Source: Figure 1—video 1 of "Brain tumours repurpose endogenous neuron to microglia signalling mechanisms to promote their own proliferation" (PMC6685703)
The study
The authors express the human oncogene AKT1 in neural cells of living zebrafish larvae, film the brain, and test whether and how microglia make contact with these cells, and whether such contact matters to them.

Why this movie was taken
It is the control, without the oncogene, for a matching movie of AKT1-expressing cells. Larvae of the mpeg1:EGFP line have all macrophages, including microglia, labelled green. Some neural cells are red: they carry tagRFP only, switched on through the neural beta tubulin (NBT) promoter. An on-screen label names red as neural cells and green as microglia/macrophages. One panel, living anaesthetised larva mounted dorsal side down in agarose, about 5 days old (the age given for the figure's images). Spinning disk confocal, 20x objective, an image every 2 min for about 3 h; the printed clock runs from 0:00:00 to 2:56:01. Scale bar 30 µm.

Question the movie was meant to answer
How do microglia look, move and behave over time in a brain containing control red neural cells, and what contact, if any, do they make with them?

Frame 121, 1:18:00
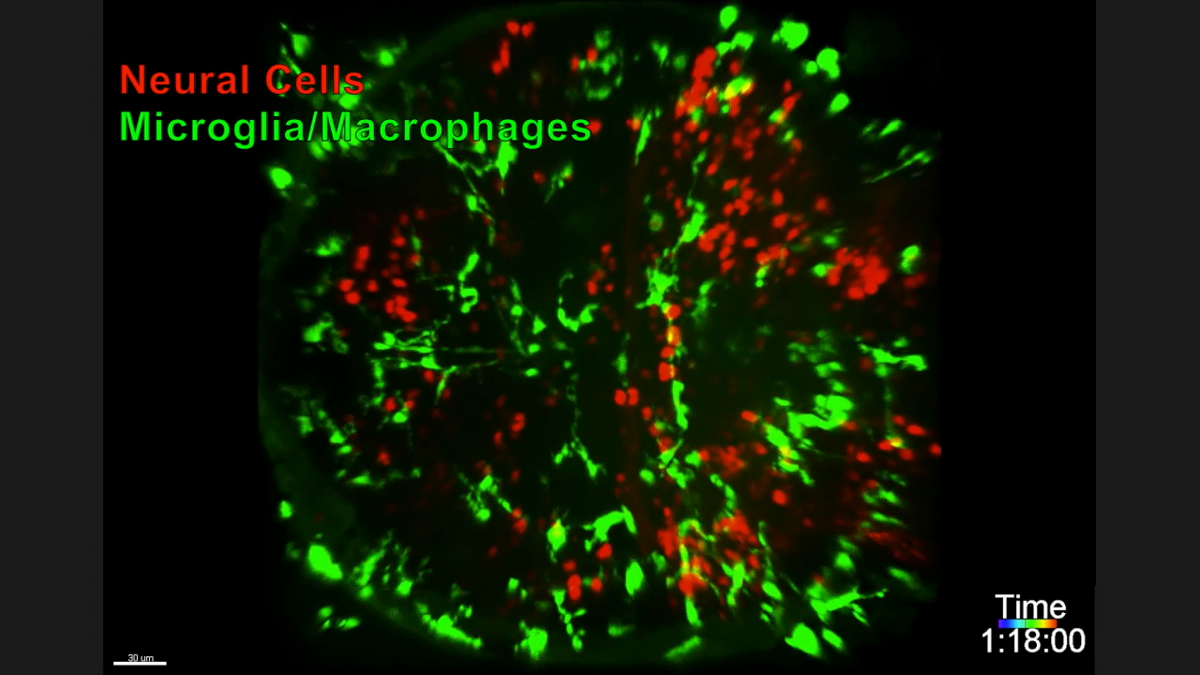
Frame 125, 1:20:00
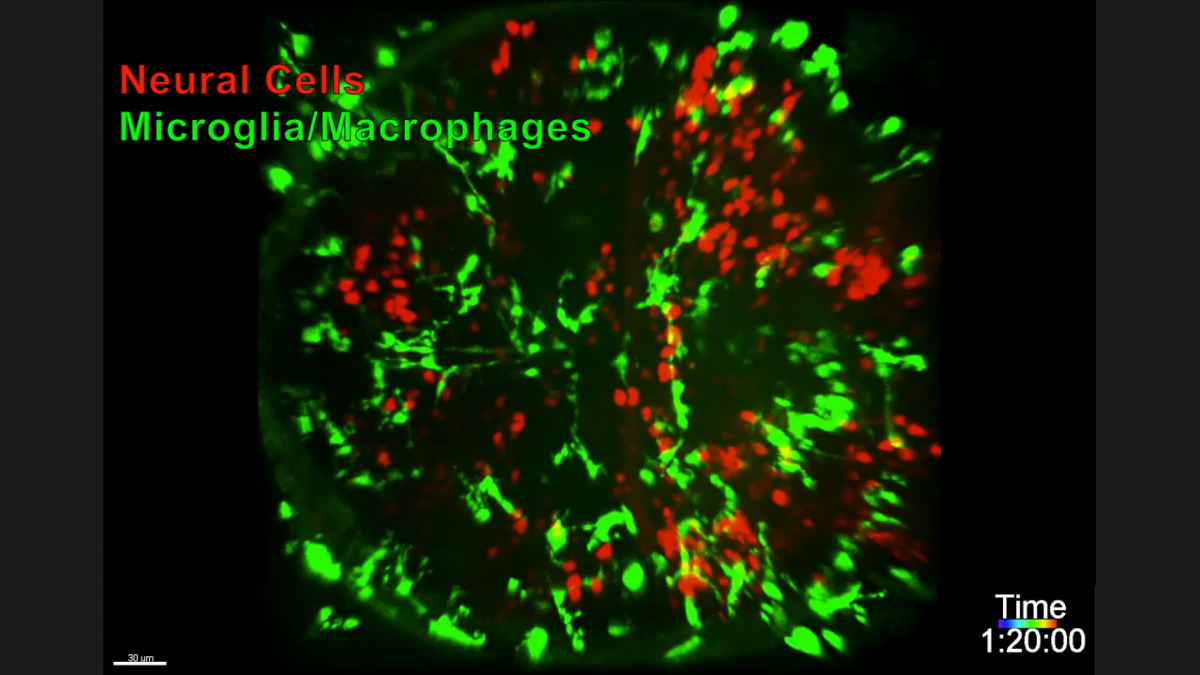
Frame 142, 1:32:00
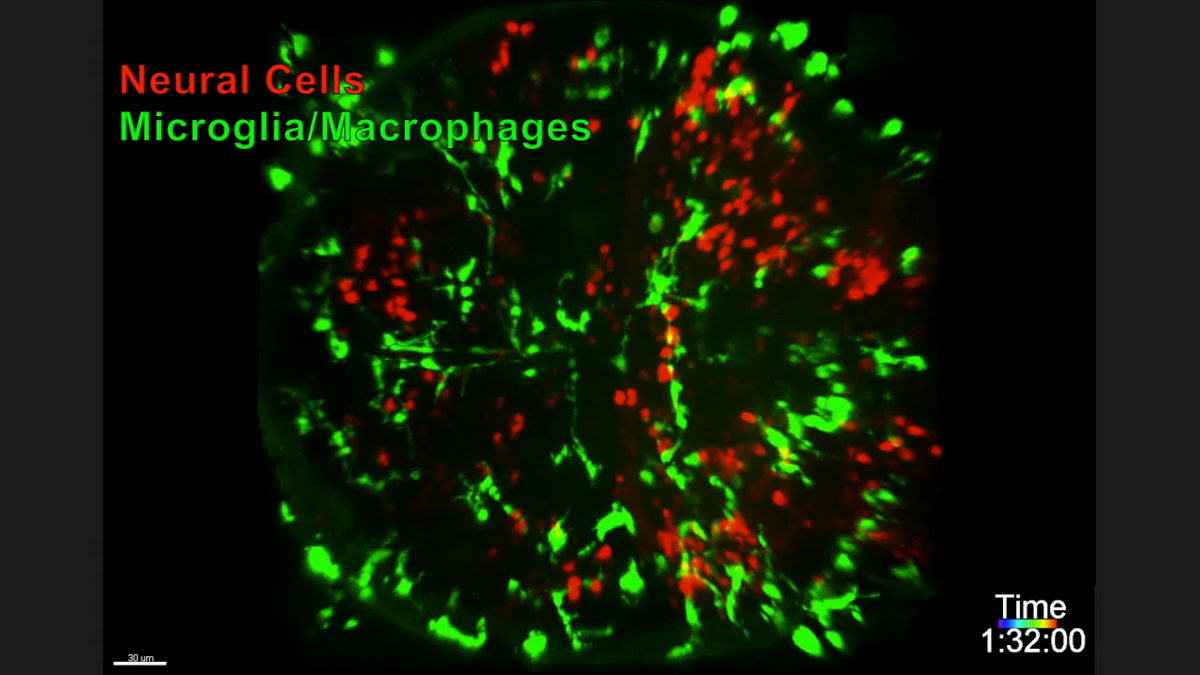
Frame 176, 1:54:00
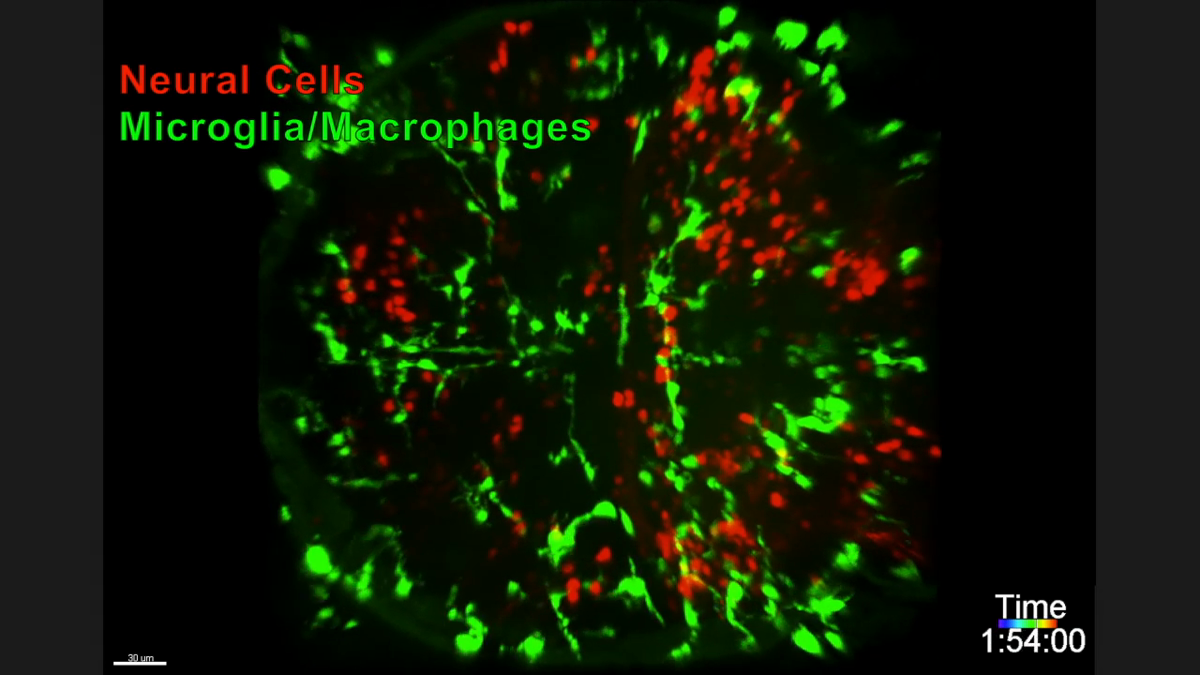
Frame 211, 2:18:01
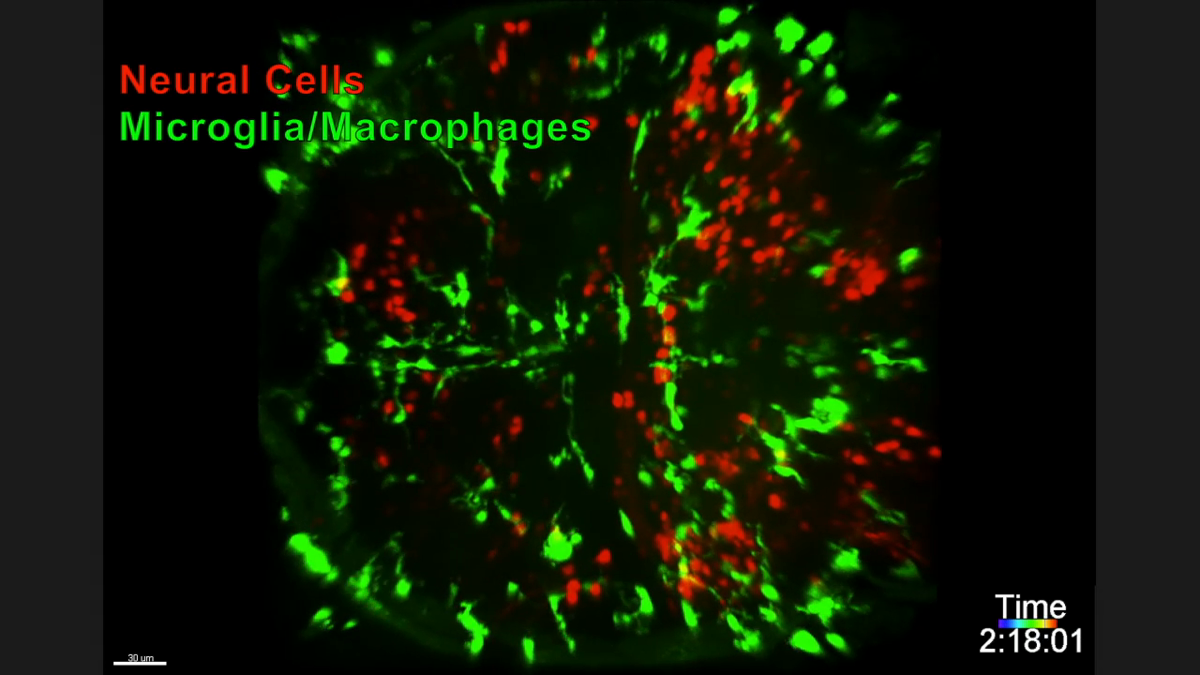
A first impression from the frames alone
One microglial cell appears to empty its bulk into a spot-bearing neighbour. Seen: the arched cell grows a thick arm across the gap (about 1:40-1:48), the two form one arch by 1:54, and the arch breaks at its far end by 1:58. The mass then recoils onto the compact cell, which rounds up at roughly twice its former area (about 130 to 230 µm² or more, from the notes). No second cell leaves afterwards, up to 2:56. Known: zebrafish microglia can take up debris of dying microglia. Inference: this could be uptake of a living microglial cell, fusion, or a cell crawling on top of the other. The arm came from the arched cell, so that cell seems to be an active partner and not passive debris. The background mentions no microglia-microglia transfer, and here it ends on the cell already holding neural signal.

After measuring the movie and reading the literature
One microglial cell crawls onto another and stays
In a control zebrafish brain one immune cell reaches out to a neighbour, pulls its whole body over in about 20 minutes and the pair then forms one round mass until filming ends; the flattened movie cannot show whether two cells are stacked, have fused, or one has swallowed the other.

The first reader saw one microglial cell apparently empty itself into a neighbour carrying a red neural spot. The event is there, once, in one pair of cells. Two separate green bodies are present at 1:42. The arched one sends out a beaded arm, reaches the compact one by 1:50, runs along its flank and branches below it. By 1:58 the rear lets go and the bulk slides along the arm. From 2:12 one mass of about 250-320 µm² remains, against 153-172 µm² for the compact cell before, and no second body leaves.

The tests that would decide what this means, depth, nuclei or two colours, cannot be run on this file. The one boundary test available failed to find a seam within the mass, although saturation weakens it.

What is seen is that the arched cell moves as a whole. The compact cell need not have swollen: its red spot stays within about 0.15 µm of its place among neighbouring red neurons, and its upper processes persist. Such stillness even allows the spots to be neural material outside the cell. I therefore favour a migrating cell that settles against or over a stationary one, at about 55%. The same pair had joined twice before and parted both times, and at one other site a mpeg1 cell moved onto small neighbours, touched or overlapped them for about 36 minutes and left them in place.

Several measurements go the other way. Of three joined episodes of this pair, the last did not end, and at 68 minutes or more it is the longest. The other site kept visible lobes and gaps, whereas this mass became smooth. Its area at 2:12-2:16 matches a simple model of two spheres becoming one, although overlap in depth would give the same. Engulfment or fusion of a living cell therefore stays possible; if engulfment, the active arriving cell is the likelier eater. Summed green cannot help, since it is saturated.

Video 2, searched with a detector that recovers this event, gave no convincing second case; videos 3 and 4 hold too few cells.

The source paper counts microglia-neural contacts; I found nothing on this in its text, Figure 1 or its supplement. The nearest paper opened reports microglial cannibalism at the same age, but of dead-cell debris, with none seen from living microglia. The original z-stacks are the next step. Until then this is a well-filmed encounter of an ordinary kind, with about a one in five chance of being more.

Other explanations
(a) Engulfment of one living microglial cell by the other, about 25%. FOR: the arm wraps the compact cell's flank; one smooth mass remains; no seam. The arriving cell is the active one, so it would be the likelier eater, the reverse of the proposed direction. AGAINST: no phagocytic cup or dark rim resolved; spot undisturbed; published zebrafish microglial cannibalism concerns dead-cell debris.
(b) True fusion, about 12%. FOR: one outline to the end, no seam, area close to a merged-sphere prediction at 2:12-2:16. AGAINST: spots stay in place; mixing cannot be measured with one colour.
(c) Arriving cell rounding before death or division, about 6%. FOR: rounding precedes necroptosis in PMC11524473. AGAINST: no burst, loss of green or division by the end.
(d) Arched cell left the volume, about 2%: contradicted by its being followed frame by frame onto the neighbour.
Drift, bleaching and splicing do not explain it; saturation and projection prevent a decision.

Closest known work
Nearest opened: PMC11524473, microglia cannibalism in 4-5 dpf zebrafish. Same: organism, age, cell type, microglia taking up microglial material. Differs: there the prey is debris of dead cells, and the authors did not detect clearing of portions of living microglia; here an intact motile cell moves onto another. Left as new: only the unproven possibility of a living pair becoming one. PMC9674339 (opened by keyword): zebrafish microglia engulf neurons by long branches or, after microtubule loss, by migrating to the target; the prey is dying neurons. PMC5821457 (keyword search): same tumour model, no hit on microglial merging. Abstract only: PMC11527359 (primer on cannibalism), PMC8527836 (cargo passed between microglia by nanotubes, not a whole body). I found no paper showing this exact event in 7 relevant searches.

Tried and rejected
Detector version 1 missed the known event, discarded. Version 2 found it plus one hit in the main movie and one in video 2; the former proved reversible contact. Integrated EGFP as a conservation test: rejected because of saturation. Red value as a tracer of mixing: in the mass it is a fixed ~17% of green, a display colour. Spot dimming (0.63) as digestion: a nearby unsaturated red neuron fell to 0.70. Seam search: no seam in the mass, but weak, since plateaus sit near 250 of 255. Area model: cannot separate fusion, engulfment and stacking.

